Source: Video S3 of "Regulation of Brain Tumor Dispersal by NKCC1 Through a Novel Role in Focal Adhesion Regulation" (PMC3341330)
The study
The authors use primary cell lines grown from patients' glioblastomas, block or knock down NKCC1 (a sodium-potassium-chloride cotransporter), and test invasion, migration, adhesion and traction forces.

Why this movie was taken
It illustrates the migration assay. NS 318 human glioblastoma cells are plated on a transparent poly(urethane acrylate) surface with nanoscale ridges and grooves, coated with laminin and meant to imitate features of the extracellular matrix. The grooves run horizontally in the image. The caption mentions no knockdown or drug. Single panel, apparently phase contrast, with no fluorescent marker, clock or scale bar. The methods for this assay give a 10× objective and images every 10–20 min for 15 h; whether this file follows exactly that timing is not stated.

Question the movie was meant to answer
How do these cells behave on a grooved surface over time: what shape do they take, do they move, and if so in which directions relative to the grooves?

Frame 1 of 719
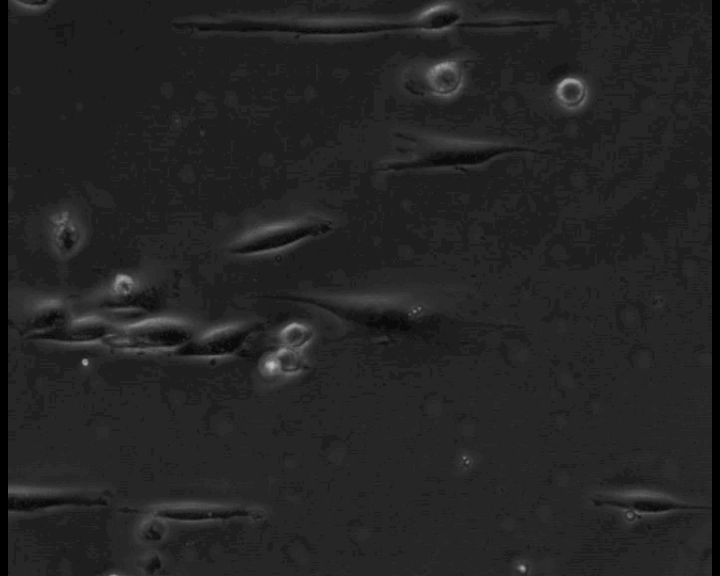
These are patient-derived glioblastoma cells on laminin-coated ridges that stand in for the aligned fibres and vessels tumour cells follow through brain. In other cells on such surfaces, integrins grip laminin, focal adhesions and actin bundles mature best along the ridges, and actin-driven protrusion at one end is coupled to myosin contraction that pulls up the rear. NKCC1 imports sodium, potassium and chloride, with water following, so it could help cells regulate volume as they move; the wider study also tests its role in adhesion and traction. Without a stated drug or knockdown, this movie probably shows baseline behaviour.

Most attached cells have already polarized along the grooves: they are spindles with thin processes at one or both ends, the longest stretched into a narrow strand many times longer than wide. Alignment is incomplete, since one compact spindle lies obliquely and another cell splits into several processes at one end, perhaps exploring more than one track. A handful of cells overlap in a chain along the groove axis. Several round, phase-bright cells are weakly attached, dividing or dying; one frame cannot say which. Nor can it show which tapered end leads, so shape predicts an axis of migration but not yet a direction.

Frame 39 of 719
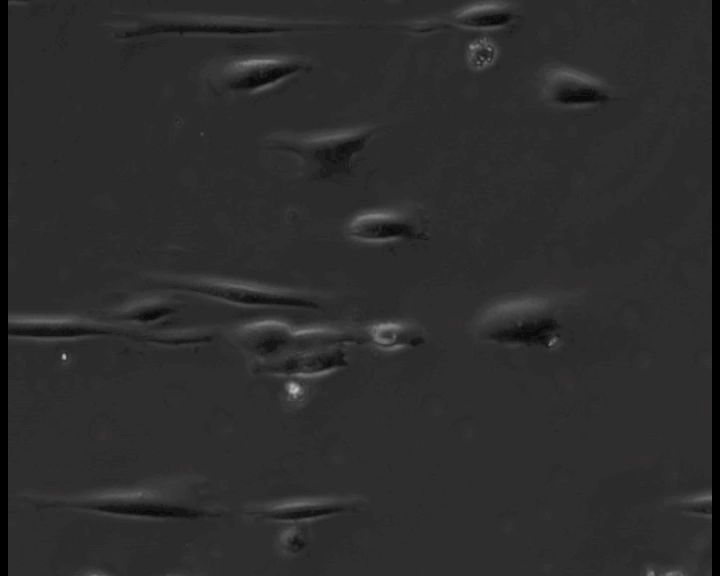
The cells are now migrating along the grooves, in both directions, so the ridges set an axis while each cell picks its own polarity. The formerly oblique spindle aligns and advances with its blunt end leading. It also lengthens a thin rear process beyond its starting point, then quickly withdraws it and becomes compact, which fits protrusion outpacing rear release until myosin contraction probably pulls the tail in. The branched cell travels the opposite way with its split end in front, curling up its old tail and spreading into a fan, so those processes were at its leading side.

The chain is loosening: one member stretches away along the grooves while others shift the opposite way, suggesting only transient adhesion between them.

Two of the round cells called weakly attached, dividing or dying are viable: one spreads in place into a teardrop, while the other travels while still rounded before becoming a spindle. Neither visibly divides.

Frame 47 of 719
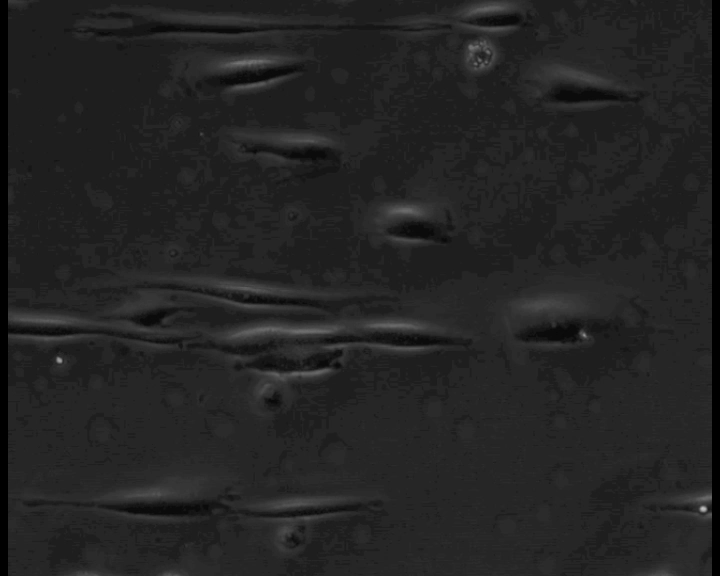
The fan-shaped cell goes through a stretch-and-release cycle. Its front advances along the grooves while its rear stays anchored and is drawn out into a thin oblique tail. That tail is then gone and the body lies further forward, narrow and groove-aligned. Rear adhesions probably held until tension and myosin contraction freed them, so its broad form was temporary.

The compact spindle advances the other way with little tail, keeping a broad leading edge, so front and rear seem better coupled here. The long cell instead pushes its forked front onward while its trailing process persists, so release lags.

In the chain, the cell with a bright ring flattens into a spindle and extends a process along the grooves. The ring's loss fits respreading, though a vacuole or overlying debris could also explain it. The chain members now form a nearly continuous strand, so the loosening noted earlier was not lasting dispersal; the cells slide and meet again, perhaps because they share tracks, without proving stable junctions.

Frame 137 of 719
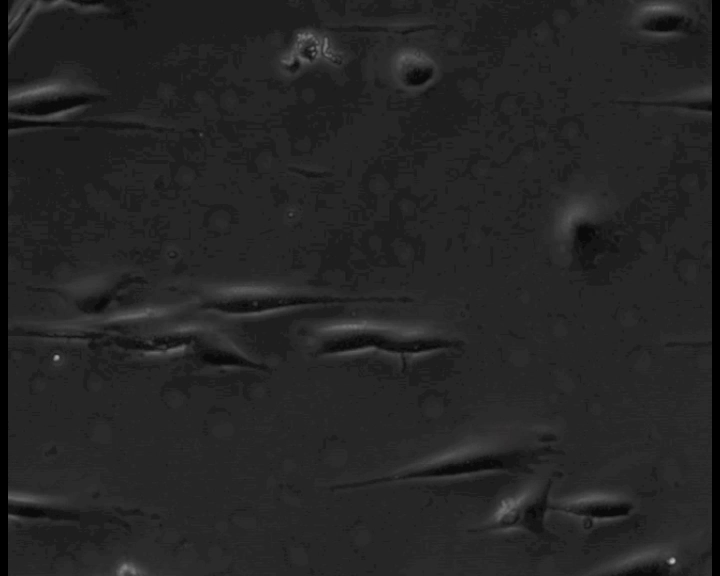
The cells keep migrating both ways along the grooves by repeated stretching and shortening. The clearest cycle is in the lower spindle: it elongates, rounds up with a ruffled front, then stretches again in the same direction, so rounding here did not erase polarity. Actin protrusion followed by myosin contraction and rear release would produce this.

Release is not always clean. Two cells moving the opposite way, including the long forked one, leave thin strands that stay put after their bodies have gone, probably tail membrane and adhesions torn off where integrins gripped laminin too firmly.

Groove guidance is not absolute: one cell runs obliquely for much of the interval before realigning, and a compact cell broadens and slows yet still advances along the axis. Two lower cells converge head-on; the one carrying granular material slows and spreads across the grooves near contact, perhaps contact inhibition.

The chain has opened a gap, supporting transient contacts. The granular round body near the top never respreads and breaks up, which suggests death or debris; it shifts just ahead of a passing cell.

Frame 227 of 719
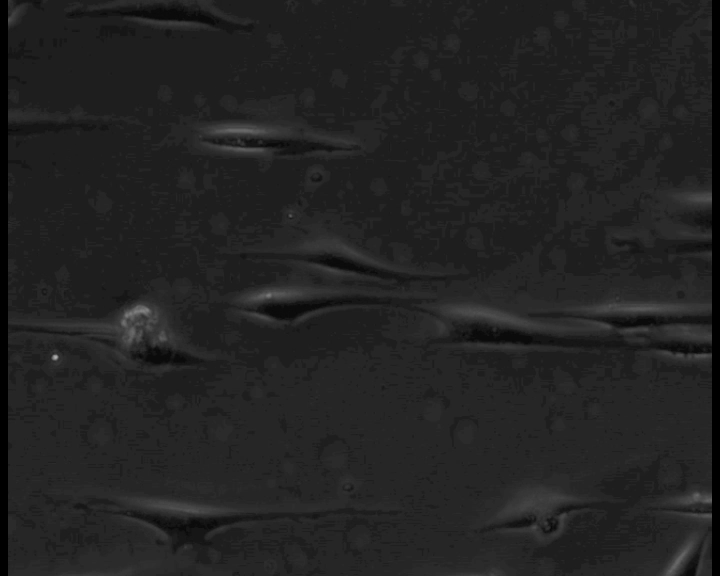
The cells keep cycling between extension and contraction, and most bodies now travel the same way along the grooves, though traffic still runs both ways. The lower spindle compacts, stretches and compacts again while advancing. In the chain, a spindle shortens into a broad body, then re-elongates and follows the two cells ahead; shared tracks could explain this without collective signalling.

The head-on encounter below ends with one cell turning back. The oncoming cell stops with its tip against the granule-bearing cell, pushes a new front out of its former rear and retreats the way it came, a thin strand joining the two until it parts. That fits contact inhibition in this cell, although pull from elsewhere cannot be excluded. The granule-bearing cell itself barely moves: its own process is drawn after the lower spindle as that passes, curves, then shortens as the cell realigns, as if a brief adhesion bore tension before releasing.

Another lower cell slows almost to a stop, with long processes along the grooves and a broad sideways protrusion, probably because opposing ends pull against each other.

The upper round cell meets the granular body while still compact, then elongates and appears to carry it along. Nearby, a cell whose body had left view returns along its own trailing process, so it has probably reversed too. A similar mass crosses the grooves, probably as loosely attached debris.

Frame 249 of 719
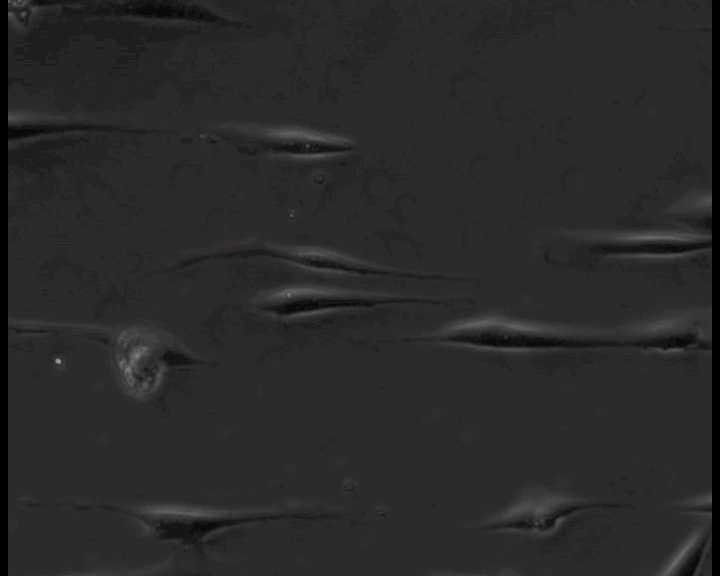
Polarity again proves reversible along the groove axis. The upper spindle first shortens and advances, then extends a thin process from its rear towards an oncoming cell on nearly the same track. After their processes meet or nearly meet, its front withdraws and its body shifts back, leaving small beads between the cells. Contact could have weakened front protrusion, but pull from an anchored tail would also explain the recoil.

One middle cell becomes thinner as it lengthens a process whose tip bends off the grooves, while its body moves little, so protrusion is running ahead of traction. Its neighbour lets go of the cell ahead and straightens its front process onto its own track without becoming shorter overall, so a brief attachment probably gave way. Another cell enters further along and travels the opposite way, so the shared direction noted earlier is not lasting.

The granular mass rolls from one flank of its carrier to the other without spreading, which favours attached debris or a dying cell. The two lowest cells remain nearly stationary, probably held by opposing adhesions.

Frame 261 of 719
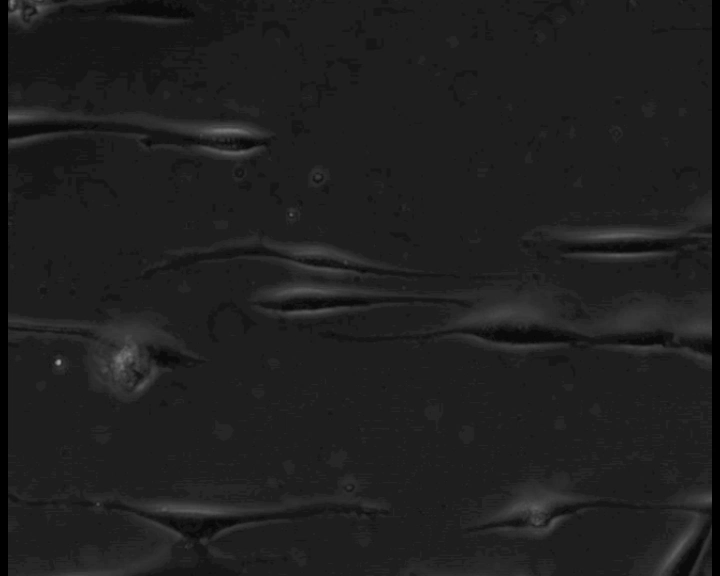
The upper spindle has completed its reversal along the groove. Its whole body keeps travelling towards the oncoming cell and its former front follows as the rear. This continues steadily rather than as one snap, which favours repolarization or sustained contraction over simple elastic recoil. The oncoming cell's process thickens and now runs alongside the spindle's leading tip, so contact is not making the spindle retreat. Adhesion between the cells could also be pulling it in, and phase contrast cannot show whether they are joined.

Other cells extend without much net travel. The thin middle cell lengthens at both ends while its body stays put. The cell below and ahead of it extends a long rear process as its body creeps the other way. The two lowest cells also lengthen along the grooves, one drawing its sideways protrusion into a narrow point. Balanced traction probably holds these bodies, consistent with the earlier reading.

The cell on the right instead advances behind a thin leading process. The granular mass remains on its carrier, still unspread.

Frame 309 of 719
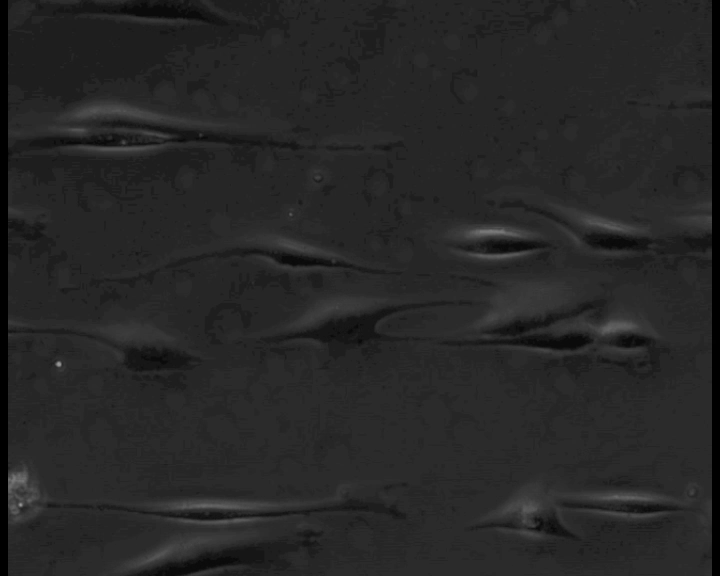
Contact now modifies groove guidance without simply repelling the cells. The upper spindle keeps moving back until it lies flank to flank with the oncoming cell, and neither turns away. A thin process lengthens in the opposite direction, but overlap hides which cell owns it.

The compact middle cell first bulges sideways, then broadens and shifts across the grooves towards its neighbour's long process. Two arms now span a smooth curved edge, which fits cortical tension between separate anchors, so attachment to a neighbour can probably compete with the ridges.

The lower cell withdraws its sideways point into an aligned spindle while its body barely moves, so losing that lateral hold did not restore migration. The cell on the right advances stretched out, then shortens sharply, consistent with rear release, as another follows behind.

The granular mass stays on its carrier, then abruptly leaves and drifts across the grooves. That supports loosely attached debris or a dying cell. Its carrier, uncovered, remains spread in place.

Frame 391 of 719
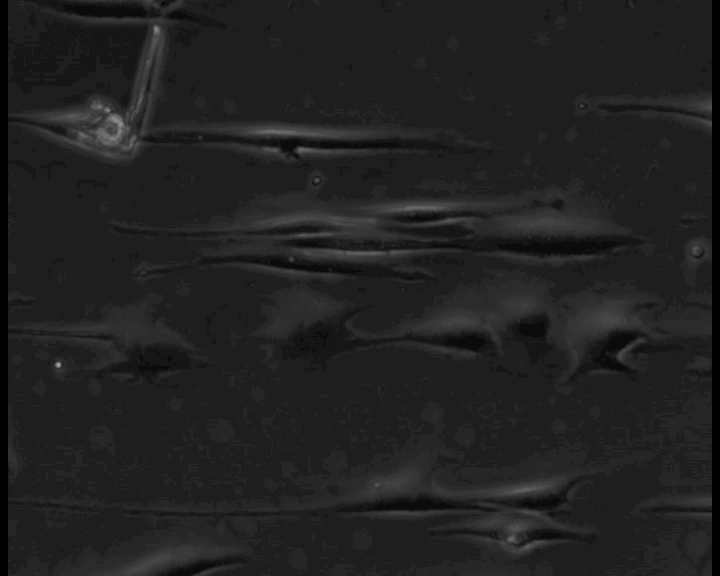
Neighbouring cells now slip past one another in parallel lanes, so contact neither halts traffic nor makes every cell turn away. The upper flank-to-flank pair separates as one leaves the field and the other advances in the opposite direction. In the middle, a cell entering along the grooves meets others coming the opposite way, and about five interleave side by side. The compact spindle among them reverses twice: it turns back and elongates until its tip reaches a cell coming up behind it, then backs away again in its original direction as that cell follows, perhaps through contact-induced repolarization or shared pull.

The long lower spindle, previously almost stationary, advances on an extremely drawn-out tail; forward traction probably now exceeds its rear hold.

Below the bundle, one clustered cell appears to slide past its neighbour, then returns and spreads pointed arms across the grooves. The broad cell's curved span collapses and it flattens without travelling, suggesting its distant anchors released.

A stiff rod and granular mass ride in with another cell, then slow down, probably as adherent debris.

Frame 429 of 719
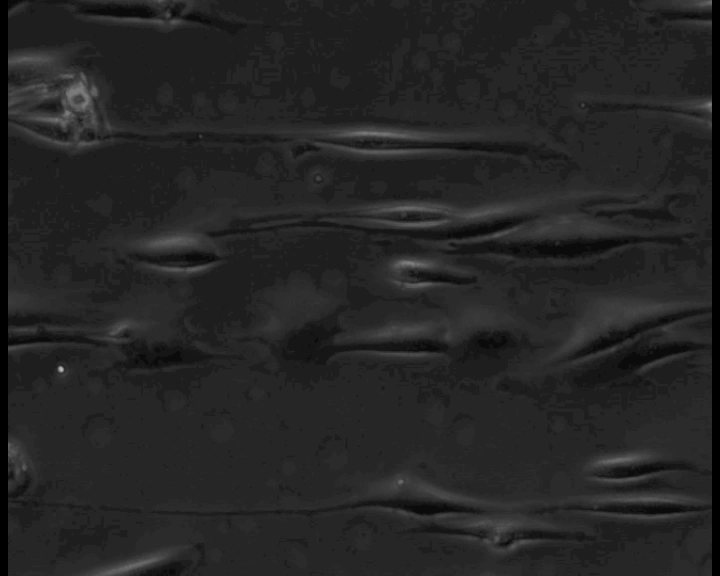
The bundle of passing cells now sorts into opposing traffic, so contact inside it was temporary and each cell kept its own polarity. One member slips out ahead of its neighbours as a compact lens. Another gradually withdraws its long trailing process while moving the other way, ending short with a blunt rear, which fits continued contraction as rear adhesions release.

Coupling is poorer elsewhere. The upper spindle's body advances while its tail thins and a small side spur stays behind, probably still anchored. In the lower pair, the front cell pulls away and compacts, but the long-tailed cell advances only slightly. Its curved lateral arm outlasts the departure before collapsing, so it was not held up by that neighbour alone. An oncoming cell then extends a process towards it.

The clustered cell with arms across the grooves re-elongates obliquely, partly restoring alignment. The adherent rod pivots as its carrier withdraws, consistent with passive cargo.

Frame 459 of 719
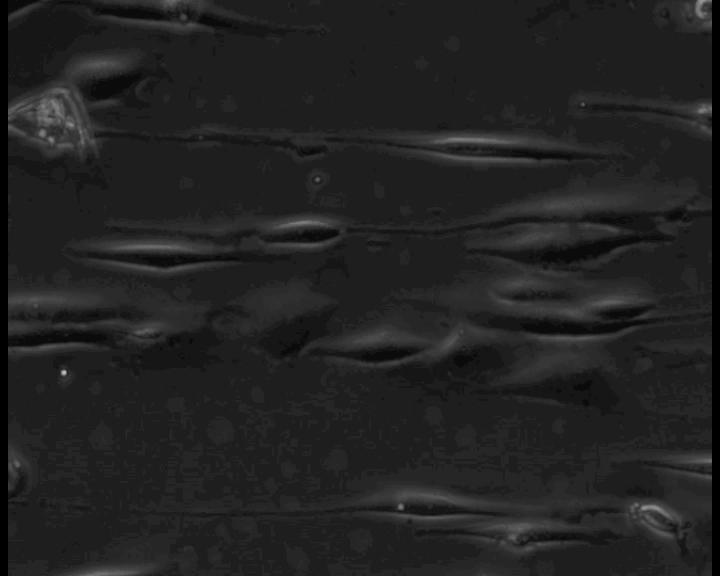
The cells keep trafficking both ways along the grooves, and front advance is still outrunning rear release. The upper spindle's body moves on while its side spur stays fixed, leaving a longer, thinner tail between them, so the spur is probably an anchored rear adhesion. In the bundle, the compact lens stops advancing and lengthens at both ends, one process reaching back towards the neighbours it left, so its polarity is probably being lost. One of those neighbours now pulls free and follows it, sliding along its own long leading process; its rear briefly forks and then smooths into a short, blunt body, consistent with the last holds being released. The blunt-ended cell moves the opposite way.

The oblique pair splits: one cell aligns and advances, while the other spreads broad and flat across the grooves, probably adhering in several directions at once.

The long-tailed lower cell pulls in its lateral arm, with a bright granule carried from the arm's tip to the body, yet barely travels. Its oncoming neighbour shortens, then abruptly seems to become a compact, phase-bright oblique body with a strand left behind. Sudden detachment and contraction fits best; early mitosis or death is possible.

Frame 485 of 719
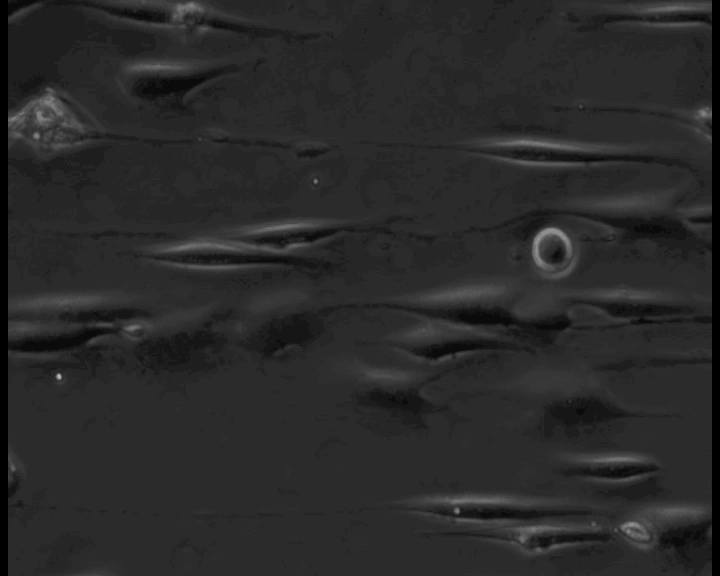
One cell in the crowded bundle abruptly gives up its spread shape, most likely to enter mitosis. It lies wing-shaped along its neighbour, then within a few frames becomes a smooth, phase-bright sphere and stays put, with small beads beside it that may be remnants of its retracted arms. In other cells, mitotic rounding combines adhesion loss, cortical myosin tension and osmotic pressure, so ion transport could contribute, but nothing here tests NKCC1. The lack of blebbing argues against apoptosis, though simple detachment remains possible and no division is visible yet.

Migration continues around it. The compact lens has reversed: it glides back until it lies flank to flank with the spindle that had been following it, and that spindle slows almost to a stop beside it. The upper spindle advances as its tail thins almost to nothing beside the still-fixed spur. The long-tailed lower cell now advances, carrying its granule, while its tail stays stretched out behind as a fine thread, so traction is overcoming the rear hold without releasing it.

The small bright body ahead of it neither rounds nor divides and now sits beside a spread cell, making debris or a dying cell likelier than the mitosis suggested earlier.

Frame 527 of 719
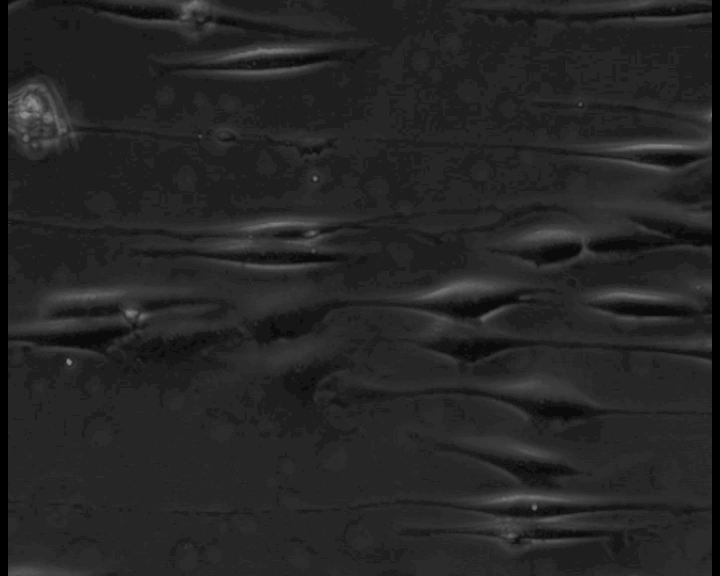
The rounded cell divides, confirming the mitotic reading. It holds its sphere, then pinches abruptly into two lobes with a ragged, blebbed surface. In other cells, an actomyosin ring drives this cleavage while cortical blebs relieve pressure. Both daughters flatten rapidly, one ahead of the other, and stretch in opposite directions along the grooves, so rounding did not erase guidance. A narrow link remains between them, probably a midbody bridge, though simple contact is possible.

Around them, a compact cell slips away along the grooves from a neighbour whose end is left forked. The upper blunt cell draws into an aligned spindle. The long-tailed, granule-carrying cell advances steadily, its tail still a fine thread behind it. An oncoming lens tilts obliquely as it passes above, and another cell extends a long process to a still-broad neighbour, showing that alignment remains dynamic.

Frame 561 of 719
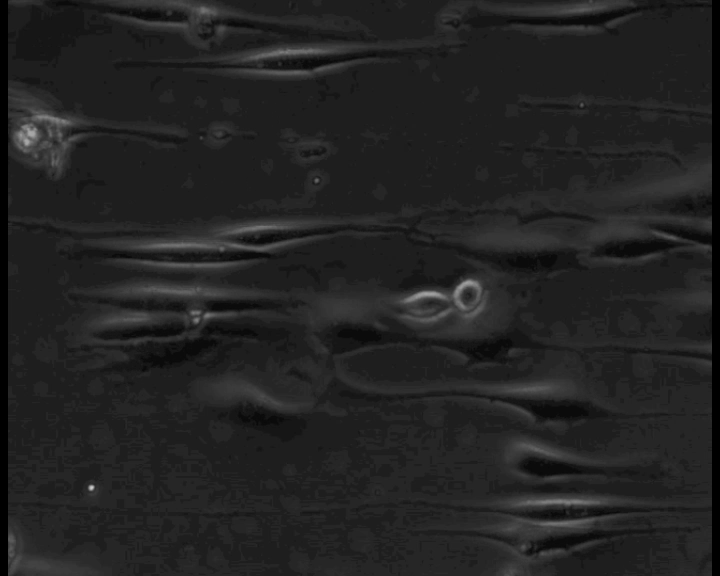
A second cell goes through mitosis, repeating the earlier sequence. A cell with a lateral arm collapses into a lemon shape and soon a phase-bright sphere that stays put. A thin beaded thread remains where its process lay, probably a retraction fibre holding it to the laminin. It later splits into two lobes almost along the grooves; one daughter is already tapering along them while the other stays round, so respreading need not be synchronous. The first division's daughters, still touching at the start of the interval, now part along the grooves and leave a clear gap, so any bridge between them has gone.

Rear release elsewhere is partly by breakage. The upper spindle leaves the field, and its tail parts, with the fixed spur closing into a small isolated remnant, which confirms that it was anchored. The debris-carrying cell thickens a process along that same line.

The oblique lens holds its pose, then quickly loses its tail and aligns. The broad cell slides across the grooves, and its neighbours' processes meet in a smooth curved edge, probably tension between anchors or contacts.

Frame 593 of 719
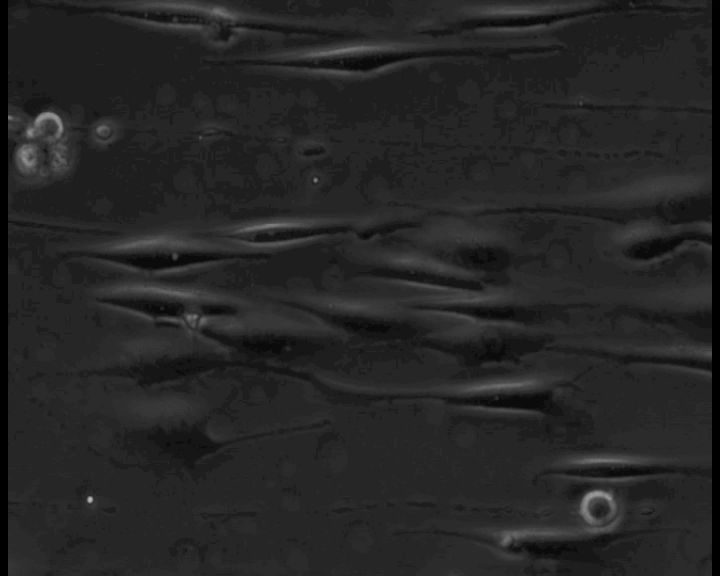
Division now recurs within the migrating population. The two daughters respread almost together: the one that was still round flattens soon after its sister, and both become groove-aligned spindles lying partly side by side. The upper one then withdraws its tip and shifts back while its sister edges the other way, so each probably repolarizes independently.

A long-tailed lower cell enters the same sequence. It stays spindle-shaped for most of the interval, then abruptly bulges into a phase-bright lens and a smooth sphere, leaving a beaded thread where its tail lay. Mitotic rounding fits best, but no cleavage is visible yet. The debris-carrying cell also loses its long process suddenly, leaving bright round bodies; mitosis, detachment and death remain possible.

Elsewhere, the curved span between processes collapses, and one bordering cell reverses, blunting its former front. The broad cell travels with a drawn-out oblique tail, while the upper spindle advances as its rear shortens.

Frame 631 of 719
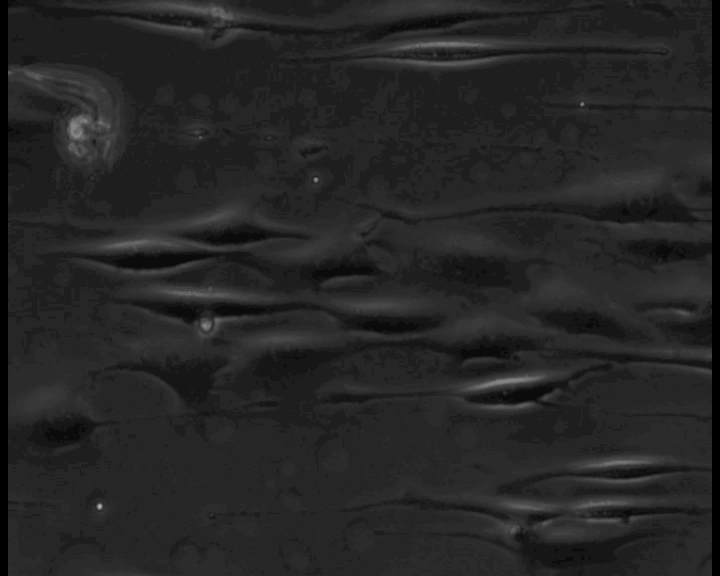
The third mitosis completes, confirming the earlier reading of the lower rounded cell. It holds its sphere, then cleaves into two blebbed lobes set steeply oblique to the grooves, nearly halfway to crosswise. As the daughters flatten, one slightly ahead, the pair swings into line with the grooves within about 10 frames, and both become overlapping, aligned spindles. Their adhesion and sensing of the ridges therefore recover rapidly after division, even from a badly aimed cleavage; retained threads along the mother's track may help to pull them straight.

The debris-carrying cell shows no such outcome. Its bright bodies lose their ring-like form and shift along the grooves as a folded, fibrous sheaf comes in behind them. No paired daughters emerge, so death or detachment with attached debris now seems likelier, although the sheaf could hide a living cell.

The upper spindle advances steadily with front and rear keeping pace, showing well-coupled protrusion and release. The broad cell also travels, trailing a thin tail, and its neighbour is left with a smooth concave edge, probably under tension between anchors. In the bundle, one spindle slides back until it overlaps a nearly stationary neighbour, again without recoil.

